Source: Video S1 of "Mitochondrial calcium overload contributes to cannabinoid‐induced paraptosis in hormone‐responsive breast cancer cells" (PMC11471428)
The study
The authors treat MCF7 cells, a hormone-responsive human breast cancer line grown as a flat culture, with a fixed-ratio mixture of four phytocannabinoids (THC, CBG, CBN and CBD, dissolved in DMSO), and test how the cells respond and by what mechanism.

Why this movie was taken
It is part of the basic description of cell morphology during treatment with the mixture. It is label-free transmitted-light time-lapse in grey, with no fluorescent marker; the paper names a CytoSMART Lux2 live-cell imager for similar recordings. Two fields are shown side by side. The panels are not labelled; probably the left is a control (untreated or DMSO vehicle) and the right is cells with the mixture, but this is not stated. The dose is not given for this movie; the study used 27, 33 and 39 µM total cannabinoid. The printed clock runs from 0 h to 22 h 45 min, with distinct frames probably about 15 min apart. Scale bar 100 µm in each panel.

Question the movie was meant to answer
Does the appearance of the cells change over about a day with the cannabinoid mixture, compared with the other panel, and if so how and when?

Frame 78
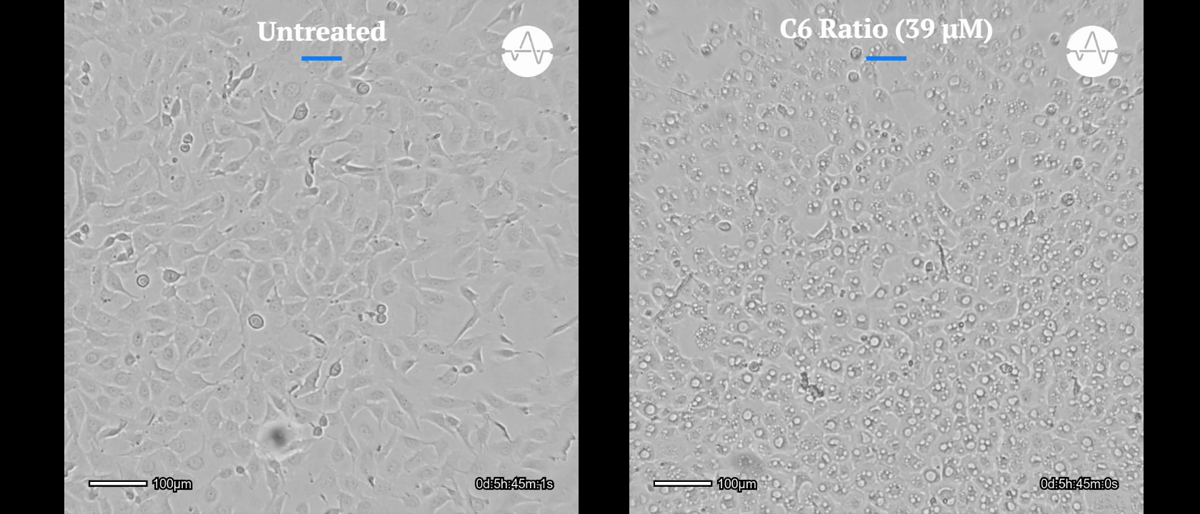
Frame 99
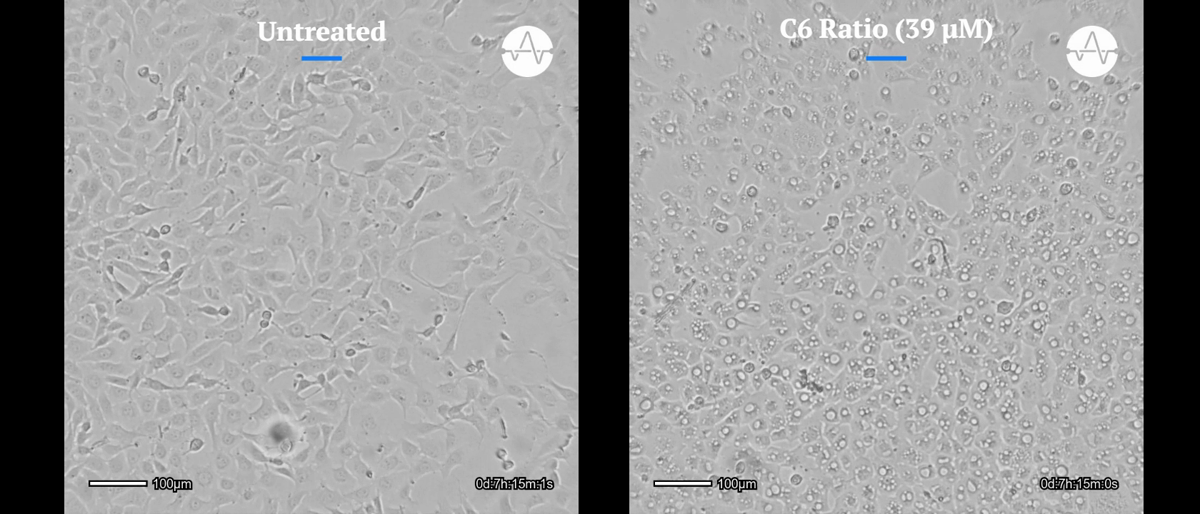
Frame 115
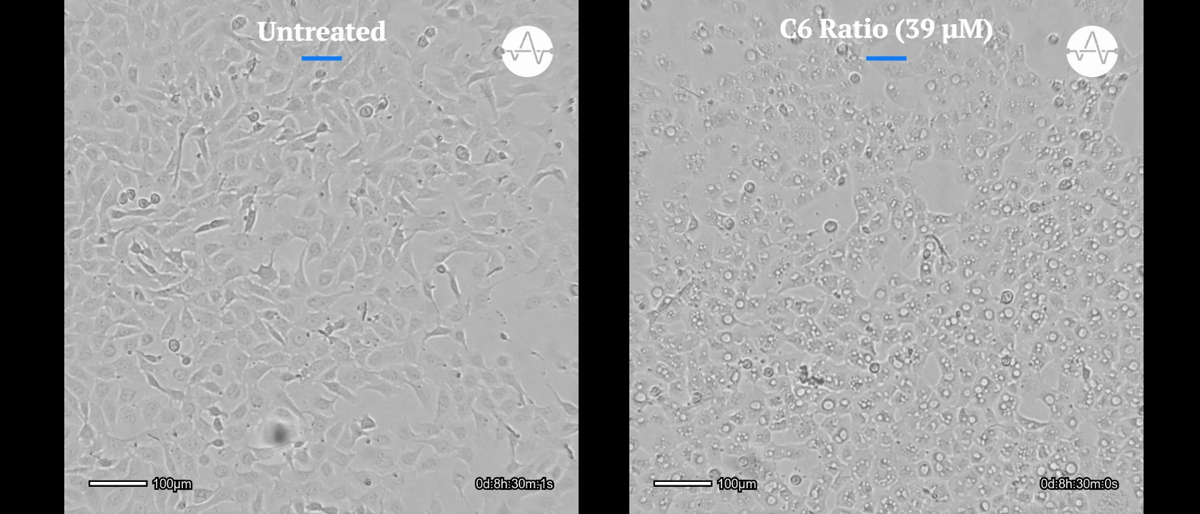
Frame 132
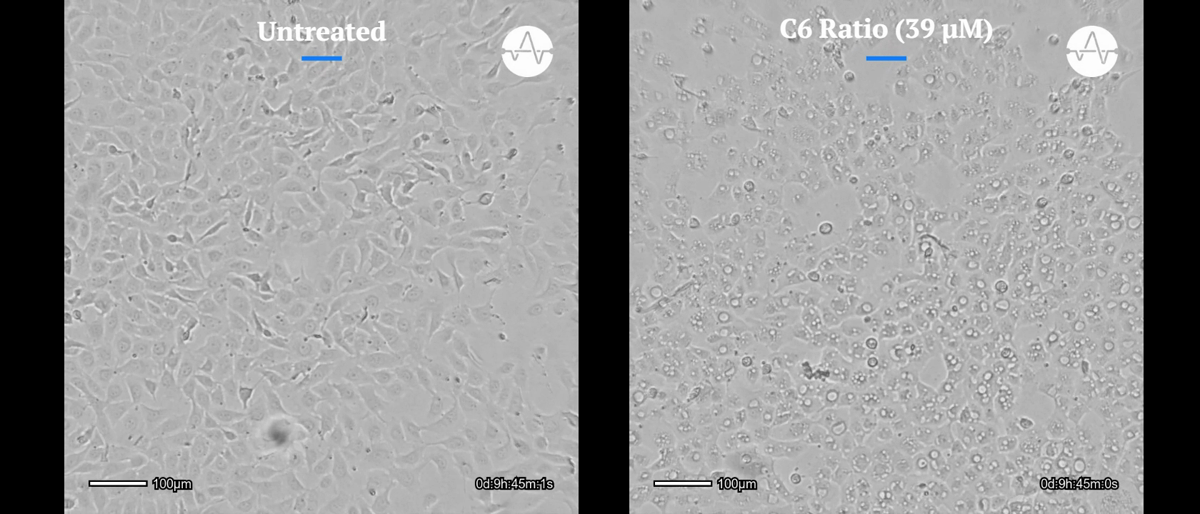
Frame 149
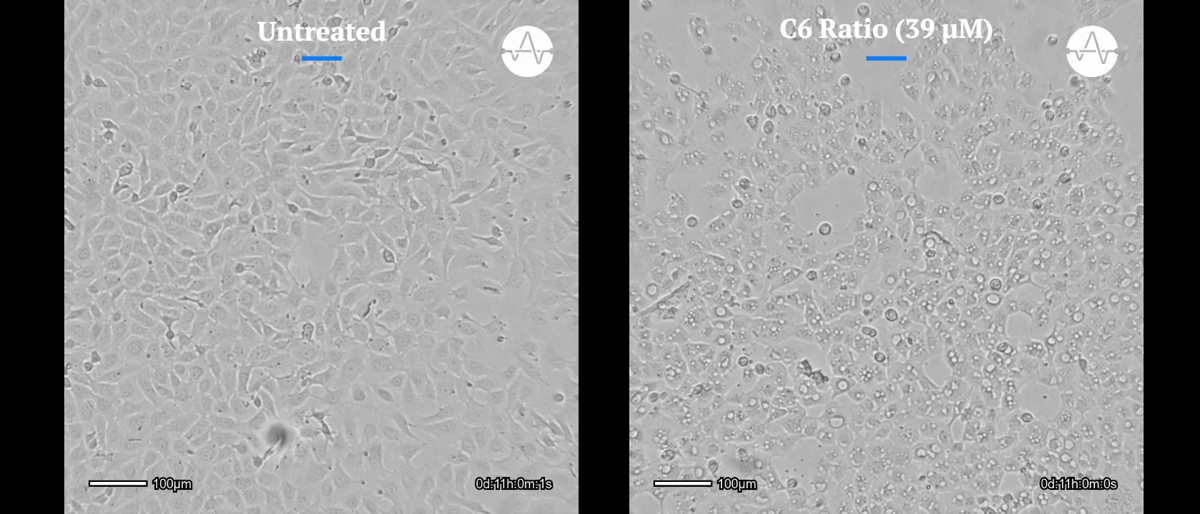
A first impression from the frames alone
A contracted, blebbing cell stays almost fixed in place for about 15 h, so it is probably tethered rather than detached. Frames: the cell bordering the first gap contracts and blebs between about 6 h and 7 h 15 min, then becomes a sphere. From about 9 h to the end it barely moves relative to the strand of debris and the nearby rim, although it stands alone on bare substrate while the sheet rearranges around it. From about 20 h 15 min it pushes out a lobe, and by 22 h 45 min it is one oval body again. Inference: a freely detached cell should drift or roll, so residual adhesions or retraction fibres probably hold it. The late reshaping suggests a cortex that still works, so this may be a long-lived, non-spread state and not simple death. The notes call this failed adhesion; the stationarity suggests incomplete loss.

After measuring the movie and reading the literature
A rounded drug-treated cell stays put, then reshapes
One breast cancer cell rounded up under a cannabinoid mixture and stayed almost still on bare plastic for about 11 hours, stiller than a loose cell is expected to be, then pinched into two lobes that traded size and merged again, so it was probably stuck down and still mechanically active.

What is missing comes first: no marker of adhesion, death or chromosomes, no washout, and no proven-free sphere for comparison. What follows concerns one cell.

A cell at the edge of the first gap in the treated sheet pulls in, blebs violently and rounds up by 7.5 h. It shifts about 18 um away from the rim until 9.25 h, a step the first reader missed. From 9.25 to 20 h it is almost fixed: median step 0.8 um per 15 min and 6.5 um of slow creep, against steps of about 0.4 um and net 0.2-2.8 um for specks on the plastic.

Is that surprising in still medium? I estimated thermal motion: a loose sphere of this size should move about 3-10 um per interval and 18-68 um over the period. The cell does not. A needle-shaped object in the same gap moves about 16 um in one interval and more later, so loose objects there can move, though flow may carry it. The cell is therefore probably bound. By what is not seen: fibres, integrin remnants and nonspecific stickiness all fit. Its interior pattern hardly turns, but that test lacks a control.

It is not shown to be general. In the treated field 3 of 26 tracks meet a strict stationary criterion (at least 5 h, net 6 um or less); the median net movement is 11.3 um. The one independent recording has almost no isolated spheres, and the third video is the same field again.

The late phase is the more telling part. From 20.25 h the cell elongates into two lobes that trade projected area in both directions (left 212 to 134 to 295 um2, right 172 to 280 to 99). The neck narrows to 6-7 um and the lobes then merge. Total area is 385-421 um2, higher than before (about 360) or after (about 380). A passive corpse is unlikely to do this. Cortical contraction, known in non-adhering cells, or failed division, known in cells without adhesion, would fit. Violent entry and lobe swapping favour the first; the long round period and a non-significant rise in early mitosis leave the second open. It is one swing in one cell, and none of 8 other rounded cells clearly repeats it.

The paper describes vacuoles and viability, not single-cell fates. Its viability assay rinses plates under running water, so weakly held live cells could be counted as lost; this is an inference. Nearest known is active rounding after partial adhesion loss. Overall: a real, ordinary kind of behaviour with a modestly interesting ending.

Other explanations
1. Free cell held down by gravity: about 12%. For: still medium; late axis turn. Against: lateral motion far below the diffusion estimate, though a very thin lubrication gap or viscous residue could slow it more than I assumed. The rotation test has no control and counts for little.
2. Passive corpse stuck nonspecifically: about 23%. For: long round state, slight shrinkage (about -0.8 % area per h), no dye. Against: lobes change size in both directions and re-merge. A late blebbing death at the end of the record is not excluded.
Rivals 3 and 4 concern only the late dumbbell, and can hold whatever the bond.
3. Failed cytokinesis after long mitosis: about 25%. For: round for about 13 h, 6-7 um neck, near-equal lobes at 21.5 h, regression; Fig. 2 early M 23+/-17 % versus 6+/-8 % DMSO, non-significant. Against: violent entry, lobes swap size, no chromosomes seen.
4. Cortical shape oscillation of a non-spread cell: about 45%. For: reciprocal lobes. Against: one swing only, 15-min sampling can alias, total area not constant.
5. Drift, repeated frames or registration artefact: under 3%; tracked on unique frames against fixed specks.

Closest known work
Nearest: PMC10165398 (opened). Interphase HeLa cells losing part of their adhesion round up by actomyosin contraction and leave retraction fibres. Same: contraction, rounding, partial adhesion. Differs: Accutase, minutes, protocol chosen to avoid blebbing. What is left as new: half-day immobility and late lobe exchange of 1 drug-treated MCF7 cell.
PMC2705188 (opened): non-adhering cells contract on microtubule loss, through RhoA. Same: contraction without spreading. Differs: nocodazole, other cells.
PMC3741384 (opened): cells in suspension form dumbbell doublets with blocked cytokinesis; after re-attachment some lose the constriction. Same: dumbbell, regression. Differs: proven mitotic cells in suspension.
PMC10104879 (opened): mitotic cells weaken matrix adhesion yet are anchored by retraction fibres. Same: round but anchored. Differs: mitosis.
PMC7587381 (opened): C6 in MCF7 gives blebbing and shrinkage, called apoptosis. Same: mixture, line, blebbing. Differs: stills only.
PMC6414319 (abstract only): dynamic versus apoptotic blebbing.

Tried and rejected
Video S3 left as replicate: rejected, same field. Ring-template tracker across panels: usable for isolated spheres, but mislinks in the crowded field, and was tuned on this cell, so zero tracks elsewhere is not proof of absence. 'Many others also stay put': narrowed to 3 of 26 tracks. Speck C as reference: its track jumps. Lobe splits before 20.5 h and at 22.5 h and later cut a single body arbitrarily and were not used. Rotation as strong evidence: downgraded, no positive control and possible shading bias. Constant total area: withdrawn, it rises from about 360 to 421 um2 and falls to about 380. Other dumbbells: one other isolated sphere changes outline briefly (frame 283); no clear two-lobe exchange. Automatic needle detection worked only in frames 267 and 270.

